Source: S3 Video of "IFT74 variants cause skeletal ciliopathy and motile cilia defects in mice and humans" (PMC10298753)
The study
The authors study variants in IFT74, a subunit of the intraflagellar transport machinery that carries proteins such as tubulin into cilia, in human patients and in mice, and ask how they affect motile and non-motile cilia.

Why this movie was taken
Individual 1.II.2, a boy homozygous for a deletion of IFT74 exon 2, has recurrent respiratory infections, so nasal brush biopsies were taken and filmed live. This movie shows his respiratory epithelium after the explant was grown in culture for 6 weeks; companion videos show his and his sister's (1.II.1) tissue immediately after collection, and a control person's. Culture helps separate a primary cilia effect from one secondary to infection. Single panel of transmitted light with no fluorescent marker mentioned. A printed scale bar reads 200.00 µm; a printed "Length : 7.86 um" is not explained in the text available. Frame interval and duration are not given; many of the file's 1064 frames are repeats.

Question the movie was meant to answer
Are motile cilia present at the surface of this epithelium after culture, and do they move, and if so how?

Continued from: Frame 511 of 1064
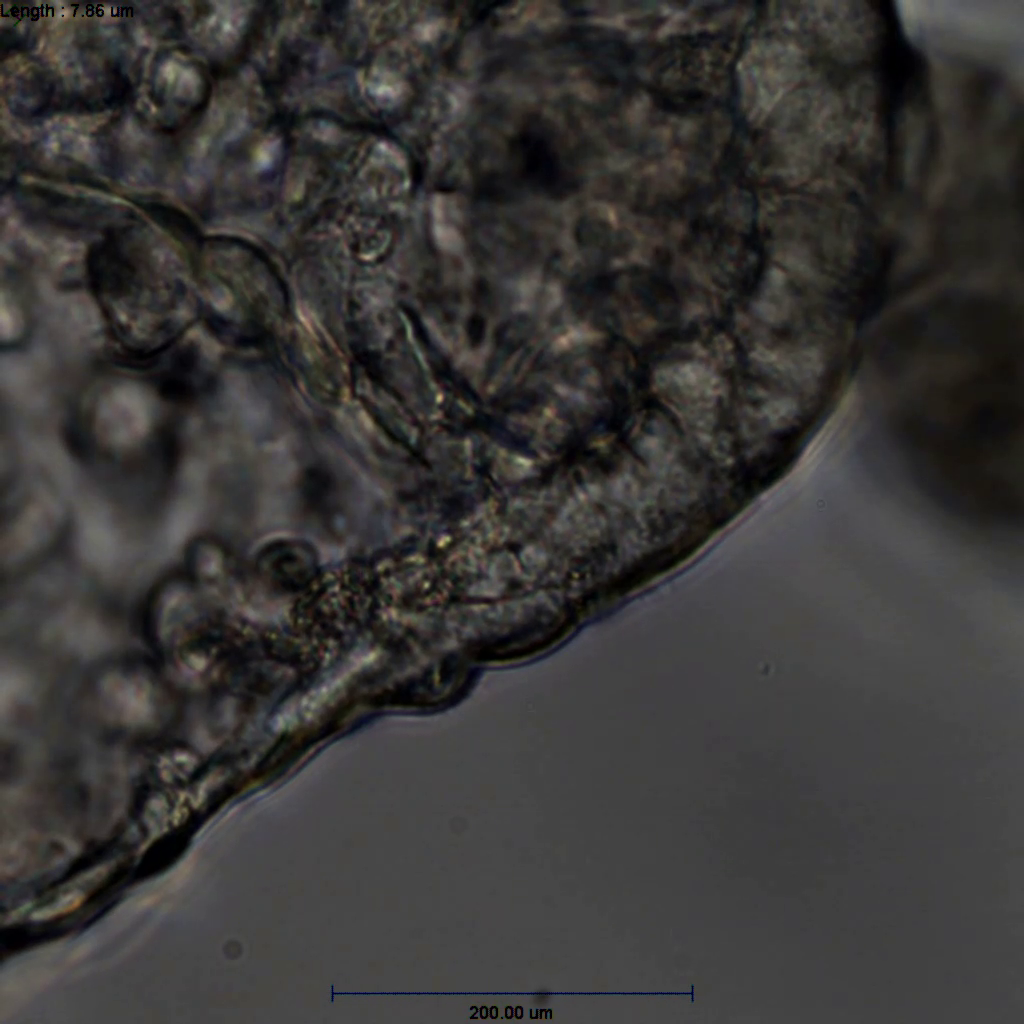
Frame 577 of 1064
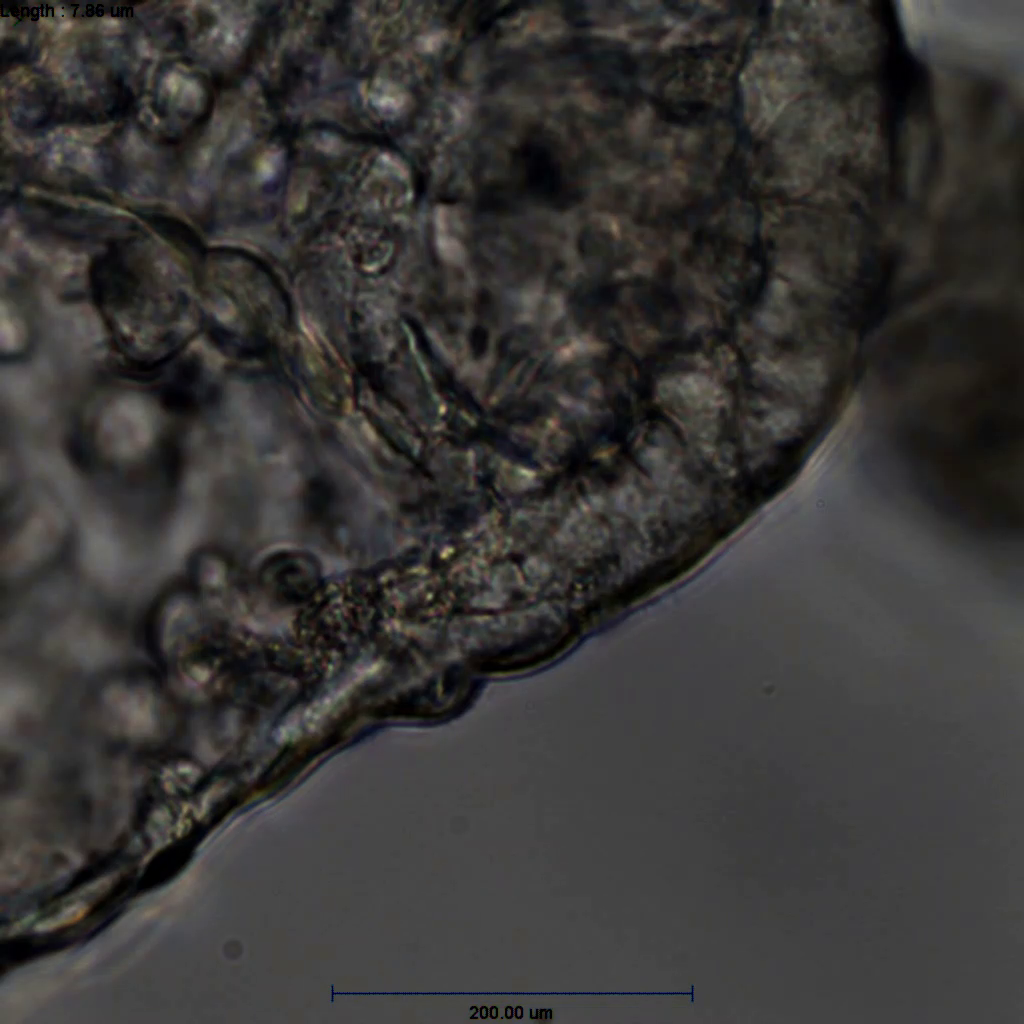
The tuft returns to larger movements, shifting near frame 513 and again near 551 by about 2 µm on the printed scale. The rest of the epithelium is passive: surface cells, bulging cells and the granular cluster shift together by about 6-7 µm without contracting, and the streaks beside the flattened margin ride along without bending.

The smaller particle in the fluid moves about 12 µm, outpacing the tissue again and slipping obliquely, partly away from the surface and partly along it, so a weak current persists. The larger particle drifts out of the visible fluid by the end of this interval.

In other nasal cultures, airway cells lose their old cilia and regrow new ones over about 3-6 weeks (PMC5364668), which requires intraflagellar transport to build each axoneme. One short moving tuft on an otherwise bare edge fits stunted, incomplete regrowth with this IFT74 deletion. The bare stretches could equally hold cells that never redifferentiated.

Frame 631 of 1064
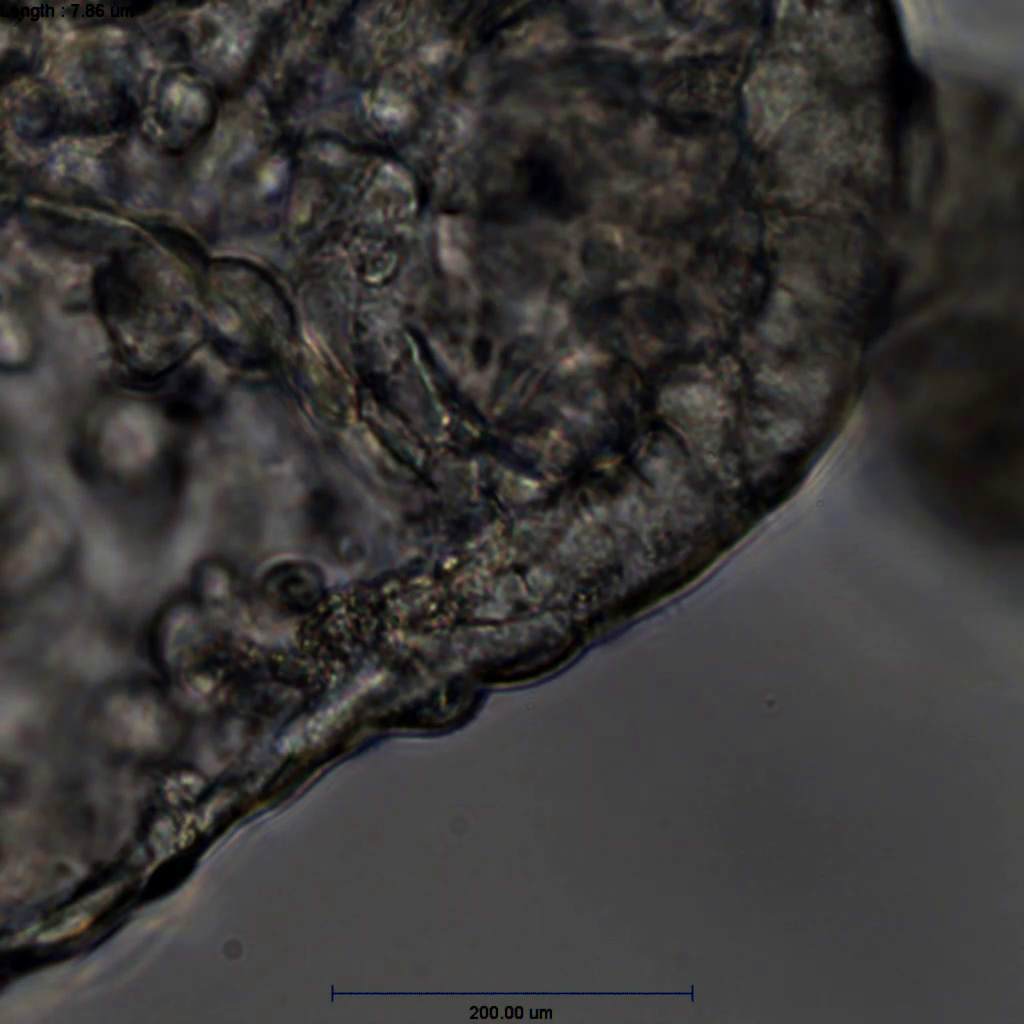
The tuft swings near frame 595 and again near 617, another short interval, and the shapes of its gaps differ from one frame to the next. At frame 631 several fine projections stand side by side along this patch and nowhere else on the margin. Surface cells, bulging cells and the granular cluster drift together by about 6 µm on the printed scale, keeping their shapes and contacts, and the streaks beside the flattened part follow.

The fluid particle moves about 7 µm in almost the same direction, so its lead over the tissue has nearly vanished again. A lead that comes and goes while the tuft keeps moving suggests that the tuft does not set it.

In other airway cultures, cells sometimes arrange themselves around internal cavities with their cilia facing inward, so the outer edge need not represent every apical surface. The deeper rounded bodies and folded borders show no separate fluttering, but many lie out of focus, so hidden motion cannot be excluded.

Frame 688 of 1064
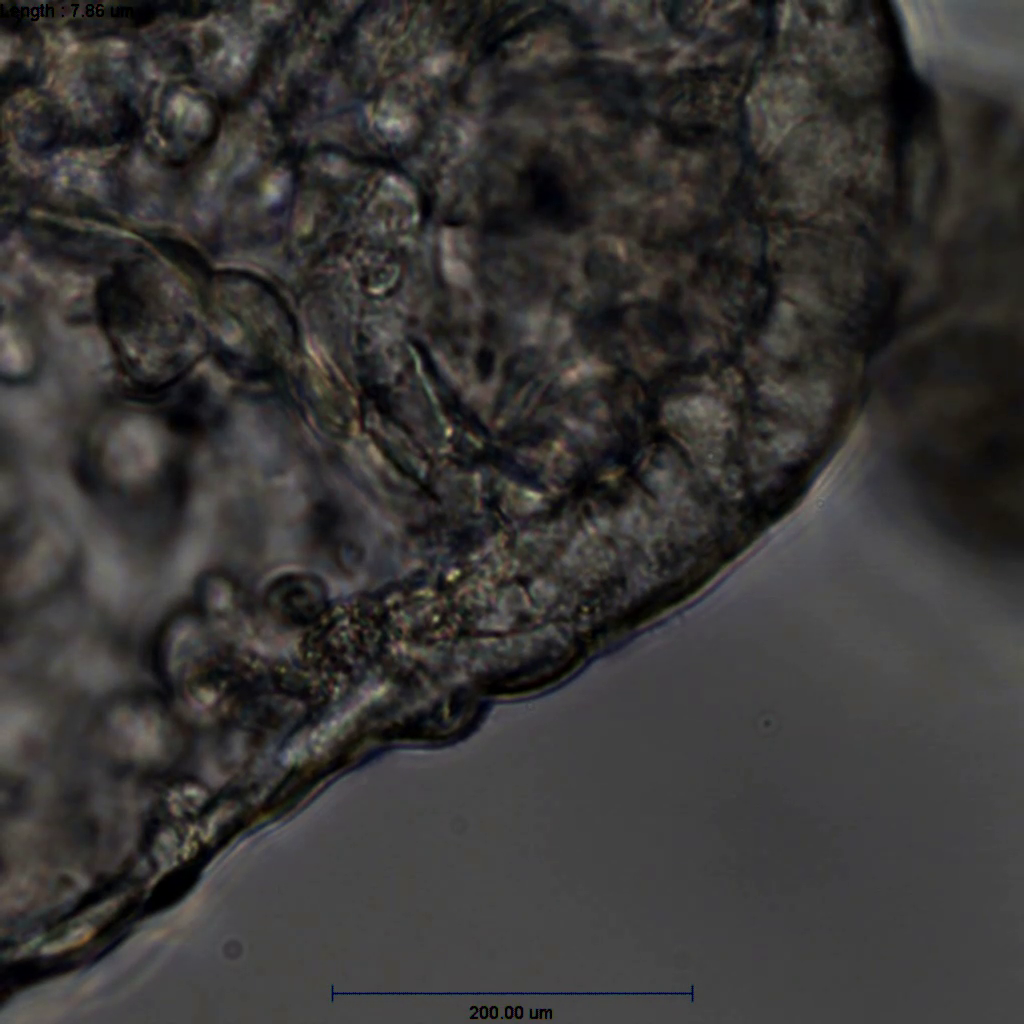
The tuft keeps moving, with a swing near frame 671, while the smooth apical edge on either side stays still. Surface cells, bulging cells and the granular cluster drift together by about 6 µm on the printed scale without changing shape, and the streaks beside the flattened margin follow without bending.

The fluid particle moves about 11 µm and veers from the tissue's path, so relative to the cells it shifts about 6 µm, mostly parallel to the nearby margin and toward the flattened side. The tuft lies on the stretch of margin nearest this particle, so a ciliary contribution is conceivable. It is still unlikely: the particle is nearly 80 µm from the edge, the tuft's movement is only a micrometre or two, and the particle's lead over the tissue has come and gone while the tuft moved throughout. The particle also looks sharper, so it probably changed depth, where the current may differ. One particle cannot define a flow field.

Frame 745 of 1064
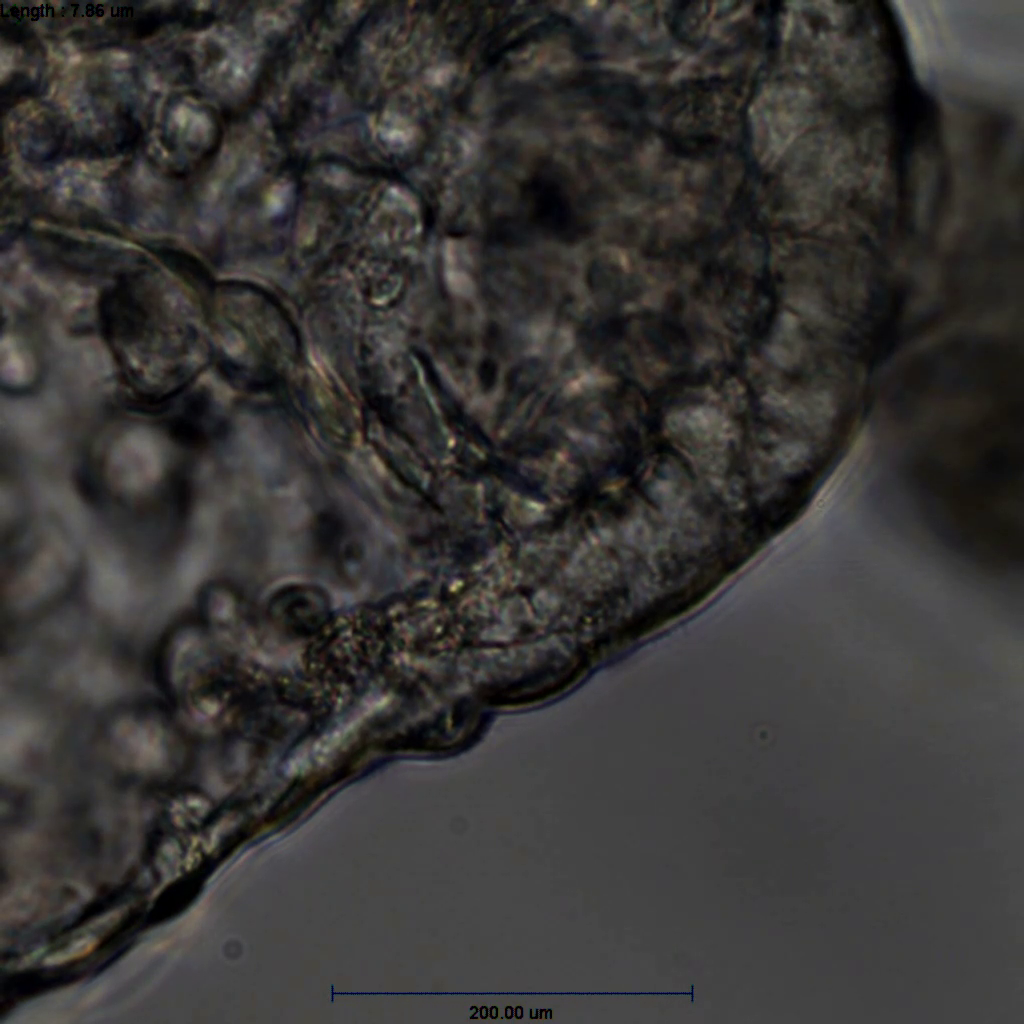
The tuft swings again near frame 733, by about 1.7 µm on the printed scale, and recovers. Surface cells, bulging cells and the granular cluster drift together by about 6-7 µm, in small steps one way, without contracting or rearranging. The bare apical edge and the streaks beside its flattened part follow.

The fluid particle moves about as far as the tissue but at a slight angle, so it shifts only about 3 µm relative to the cells, partly along the nearby margin. That is less than last time and still far from the edge, so a weak, unsteady current remains the simpler explanation.

In many patients with primary ciliary dyskinesia from missing dynein arms, cilia reach normal length but are stiff or beat poorly. Here the pattern is nearly the reverse: the few projections are short yet still move. That fits an assembly problem, such as impaired tubulin delivery, better than a motor defect alone, though the bare stretches could also be cells that never became multiciliated.

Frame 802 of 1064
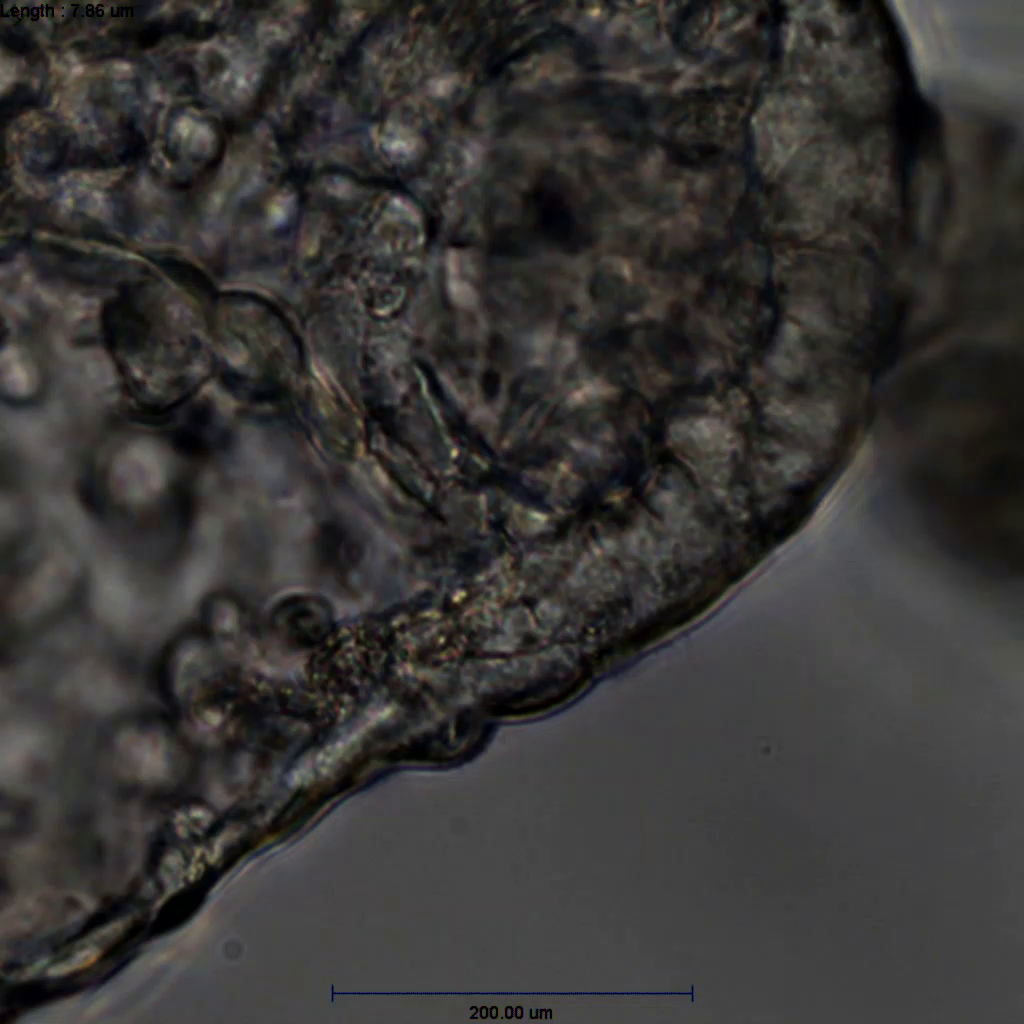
The tuft makes a smaller swing near frame 769, about 1 µm on the printed scale, while the margin beside it stays still. Surface cells, bulging cells and the granular cluster drift together by about 6 µm, steadily one way, without contracting or rearranging, and the streaks beside the flattened part move with them.

The fluid particle goes about 8-9 µm in nearly the same direction, gaining only about 3 µm on the tissue, obliquely and close to measurement error. The stronger slip along the margin noted at frame 688 has therefore not built into sustained flow, which favours a weak, variable current over ciliary propulsion.

Stunted cilia can be too short to push fluid even with working dynein. This tuft may be an example: it moves, yet no lasting flow follows it. For mucus clearance, cilia this sparse and short would probably be nearly as useless as immotile ones, which would fit the boy's recurrent infections.

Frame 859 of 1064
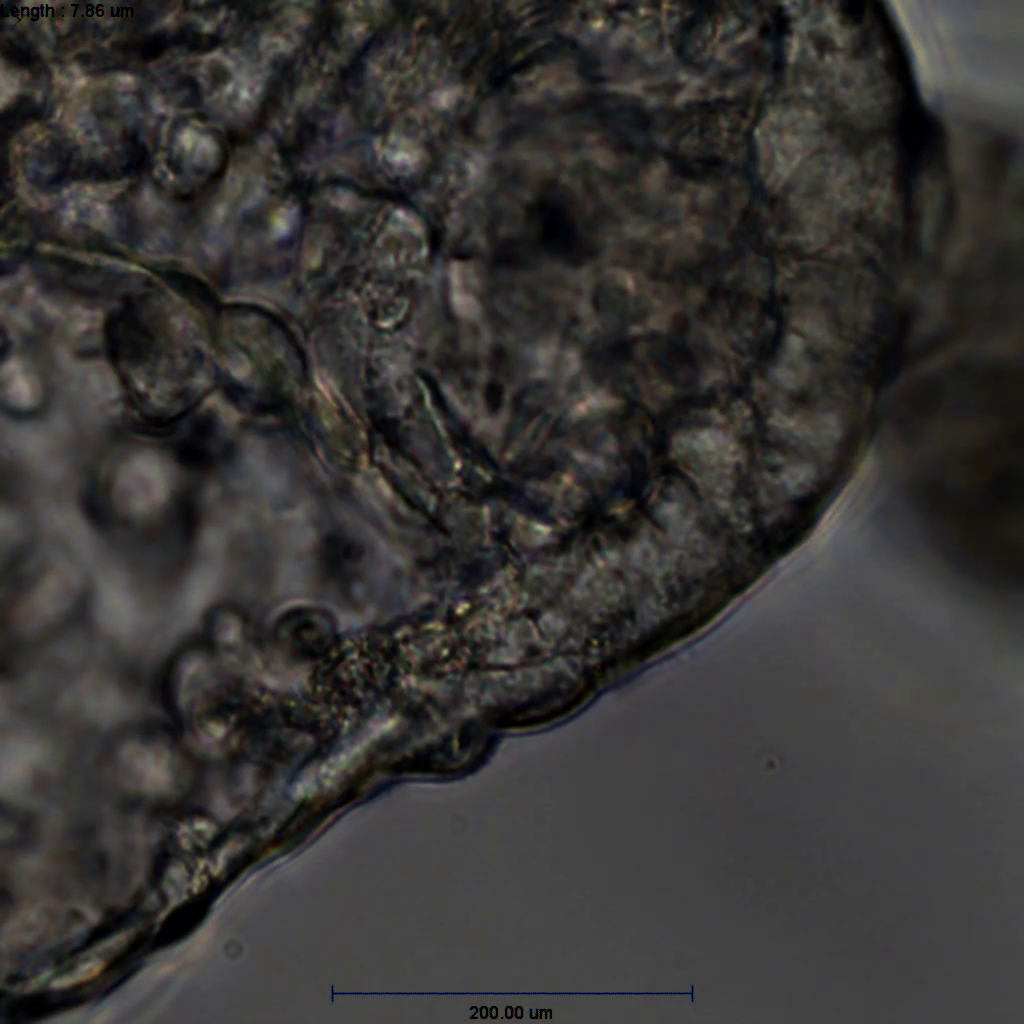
The tuft continues to swing, shifting near frame 811 by about 1.7 µm on the printed scale and then reopening. Surface cells, bulging cells and the granular cluster drift together by about 7 µm, steadily one way, without contracting or rearranging. The fluid particle travels about 8 µm in nearly the same direction, gaining only about 1 µm on the tissue, so shared drift explains most of its motion although the tuft is moving.

Around the rounded end, the epithelium keeps a thick band crossed by faint lines, perhaps the lateral borders of tall cells. The tuft sits on the margin leading into this band, where multiciliated cells would be most expected, while the flattened side shows no moving projections. The rest of the band's outer edge lacks a visible fringe. A ciliary assembly defect would explain that, but tall cells can also be secretory or basal-derived cells that never became multiciliated.

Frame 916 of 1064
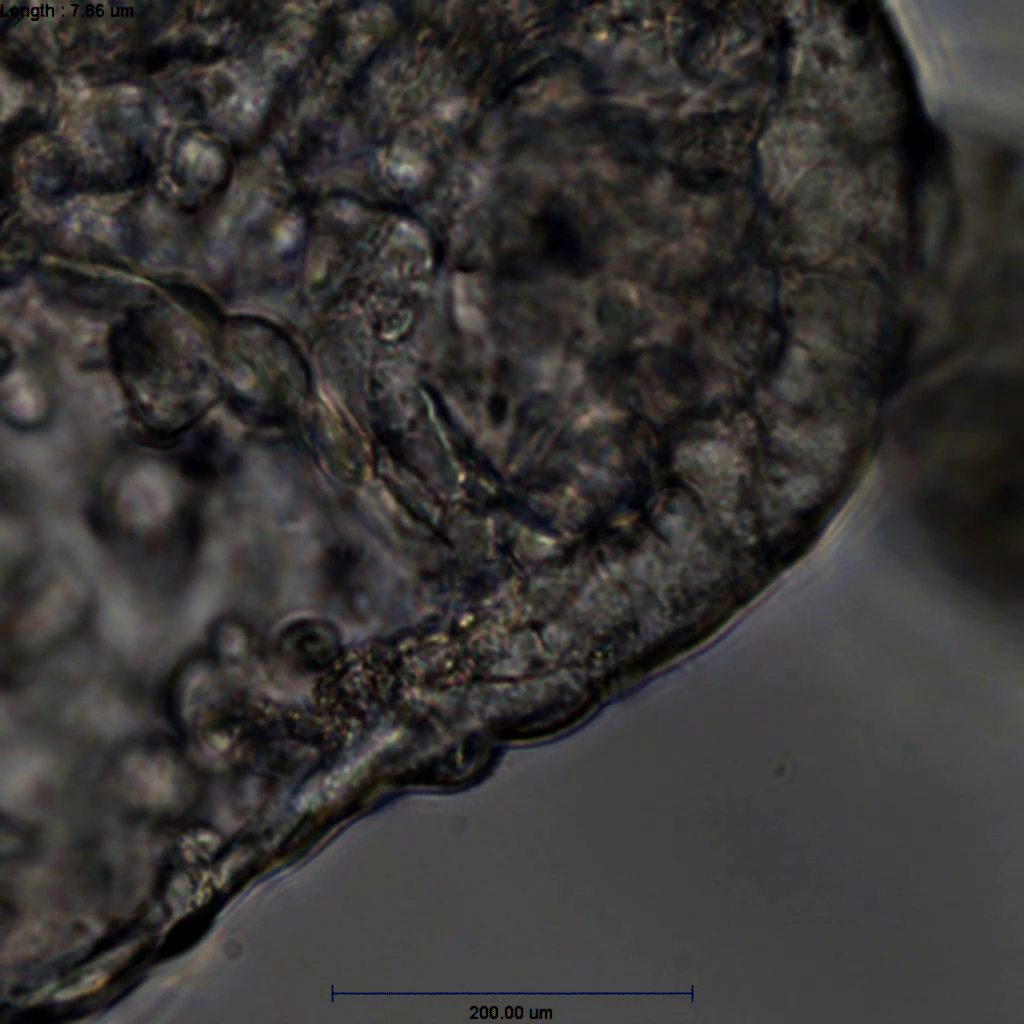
The tuft swings again near frame 873, by about 1.7 µm on the printed scale, while surface cells, the bulging cells and the granular cluster drift together by about 7 µm without contracting or rearranging. The bare edge and the streaks beside its flattened part follow without flickering. The grains in the cluster also keep roughly the same arrangement, so I see no beating cilia stirring loose material inside it. They are probably packed within cells or debris.

The fluid particle now moves only about 6 µm, at an angle to the tissue's path, so relative to the cells it slips about 4 µm parallel to the nearby margin. This slip runs toward the rounded end, opposite to the one noted at frame 688. Cilia with a fixed stroke direction should push fluid one way, so the reversal favours a weak, changing current over ciliary propulsion. The particle lies nearly 80 µm from the edge, and none tests flow close to the tuft.

